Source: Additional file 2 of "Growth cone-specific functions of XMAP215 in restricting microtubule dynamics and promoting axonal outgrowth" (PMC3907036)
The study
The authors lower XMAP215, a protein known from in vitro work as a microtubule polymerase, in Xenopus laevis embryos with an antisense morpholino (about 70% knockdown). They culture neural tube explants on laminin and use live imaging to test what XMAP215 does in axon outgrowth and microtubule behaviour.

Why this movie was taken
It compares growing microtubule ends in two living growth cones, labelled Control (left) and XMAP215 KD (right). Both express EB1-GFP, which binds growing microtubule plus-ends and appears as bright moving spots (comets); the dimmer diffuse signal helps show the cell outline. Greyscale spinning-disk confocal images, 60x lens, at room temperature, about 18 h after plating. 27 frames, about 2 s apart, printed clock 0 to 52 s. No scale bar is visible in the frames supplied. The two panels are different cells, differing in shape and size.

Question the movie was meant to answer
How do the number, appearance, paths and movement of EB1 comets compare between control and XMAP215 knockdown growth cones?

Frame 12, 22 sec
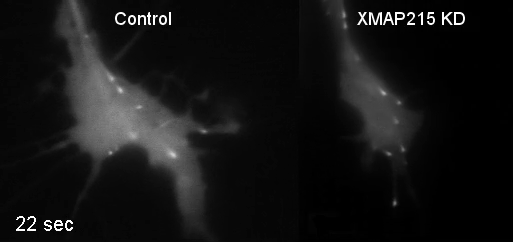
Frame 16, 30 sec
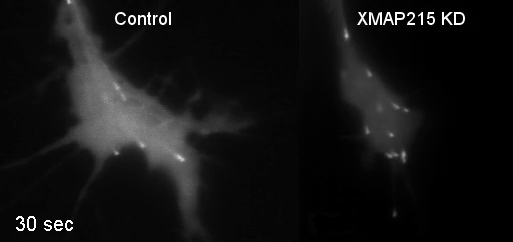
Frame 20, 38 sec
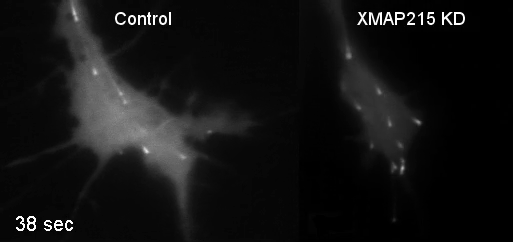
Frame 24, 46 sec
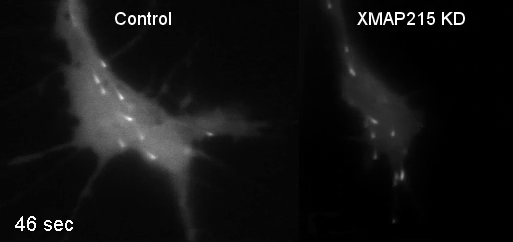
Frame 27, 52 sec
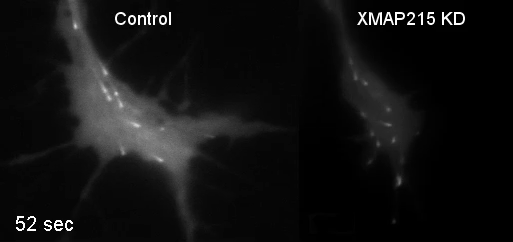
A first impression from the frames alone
Faster plus-ends without longer comets in the knockdown. Frames and earlier measurements: neck and flank ends in the knockdown outpace most control ends, yet comets are no longer and slightly shorter on typical tracks. Established knowledge: if cap turnover stays constant, faster polymerisation should lengthen EB1 comets. Inference: whole-lattice sliding or weaker rearward flow may add to end speed, or cap maturation may be faster. Bleaching could also shorten the detectable tail. This mismatch points at a mechanism rather than only a rate.

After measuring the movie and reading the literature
Faster microtubule ends, but comets not clearly longer
In one growth cone lacking XMAP215, 12 of 21 tracked microtubule ends outran the fastest of 11 in one control cone, yet most of their EB1 comets were no longer than the control's; with one cell per condition the cause cannot be told.

The decisive tests come first: tubulin speckles in these cones, raw images, more cells and blocked flow are all unavailable, and the comparison is one knockdown against one control cell. No cause is therefore shown.

When a microtubule grows faster its EB1 comet should lengthen, because EB1 marks fresh tubulin and leaves after a roughly fixed time. The first reader saw faster knockdown ends without longer comets and suggested sliding, weaker rearward flow or faster cap maturation.

Faster ends are confirmed. Twelve of 21 knockdown tracks outrun the fastest of 11 control tracks (medians 1.54 and 1.09 px/s), and kymographs show the fast neck and flank ends as straight steady lines. The difference is significant in the named frames 16-27 but not in frames 1-15. 'No longer' holds as a count: 6 of 21 knockdown comets have rears longer than the control median. 'Slightly shorter' fails in the named frames, where rear lengths match and full width is nominally greater in knockdown. The fast neck and flank comets are as long as control's or slightly longer.

Within each cell, tail length rises with speed (rho 0.81 and 0.54). Between cells there is an offset: 20 of 21 knockdown comets fall below the control line, by about 0.9 px, though 12 of those lie beyond the control speed range. At matched speed p is about 0.02. The offset keeps its sign in every split, but its interval includes zero in frames 16-27 and it shrinks under one assumed display gamma. Injected comets show that the method resolves such a difference. Bleaching predicts a worse deficit late, the reverse of what is seen, and a one-second exposure would lengthen fast comets.

Sliding predicts this sign of offset. Explaining all of it would need roughly 1.1-1.3 px/s, on my rough scale over 10 um/min, above the lattice flow displayed in Fig 4. Sliding may contribute; difference between two cells is the simplest remainder. Both are inference.

The source paper already reports both halves from this comparison: 20% faster ends over 149 growth cones and 'no obvious differences in terms of EB1 comet morphology', with sliding as a major contributor (Figs 2-5). It does not plot length against speed. The length-speed rule and a shifted line are known in dividing cells, and msps loss in fly axons shortens comets together with speed.

Verdict: faster ends confirmed; comets not longer, as a pooled count only; an altered cap untested.

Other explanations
1. Forward lattice sliding (or weaker rearward coupling) gives much of the offset. For: sliding adds speed without cap, predicting an offset of this sign; the paper's speckles show more anterograde movement in KD. Against as the whole cause: moving KD onto the control line needs about 1.1-1.3 px/s, 95% interval roughly 0.5-2.4; at my rough 0.18 um/px (Fig 2A bar) that is about 12-14 um/min, interval from about 5, versus a Fig 4 flow scale topping near 3.5 um/min and a 2 um/min mean velocity gain. F-actin flow itself was not changed (Fig 4K). About 25% as main cause. 
2. Faster cap maturation or EB1 loss in KD. For: median decay/speed 1.7 s KD vs 2.4 s control. Against: p=0.11; one cell each; gamma-dependent. About 15%. 
3. Bleaching trims the KD tail. For: KD bleaches far more. Against: the deficit is larger in frames 1-15 than in 16-27, opposite to prediction. About 3%. 
4. Merged following comets lengthen control (track 126, FWHM 7.88). Dropping that track leaves -0.67 px, so it is partial. About 5% as main cause. 
5. Motion blur: exposure is 1 s, which lengthens fast comets, wrong sign. About 0%. 
6. Location: the fastest KD ends are in the neck, and within axons the paper found no velocity increase (Fig 2J). This can inflate the speed gap; it was not matched because control has few clean neck tracks. About 2% as main cause of the length offset.

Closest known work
Nearest: PMC3907036 (opened, the source): same movie; faster ends, unchanged comet morphology, sliding. Left as new: only a measured length-speed offset in 1 KD vs 1 control cell, of untested cause. 
PMC13322201 (opened, passages): in LLC-PK1 cells EB1 comet length scales linearly with growth rate and the slope shifts with cell-cycle stage. Same kind of result; different cells and cause. 
PMC8284659 (opened, passages): msps loss in fly axons shortens Eb1 comets along with speed; ~50% XMAP215 knockdown in Xenopus neurons gave no prominent drop in comet amount. Same family; speed falls rather than rises. 
PMC8606533 (opened, passages): EB3 comet length correlates with preceding velocity in HT1080, decoration time ~2 s. 
PMC3520847 (opened, passages): ch-TOG depletion did not stop EB1 reaching ends in HeLa; no length-speed test in the passages read. 
PMC6526707 (Slater 2019): not in the open collection, not read. 
PMC5544698 (abstract only): bulk forward microtubule movement in neurites.

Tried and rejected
My first report said the offset vanishes in frames 16-27 and under gamma 0.6. That was too strong: those runs compared medians and some included contaminated KD track 27. Rerun without it, the offset keeps its sign everywhere but loses significance in the late half and weakens under gamma 0.6. 
A low detection threshold gave many texture tracks in control; amplitude and straightness filters were used. Linking errors in the fast KD tracks rejected by kymograph. Bleaching tested by early/late split; method tested by injected comets. The outgrowth movie has no comets. Pixel size is a rough estimate from Fig 2A.

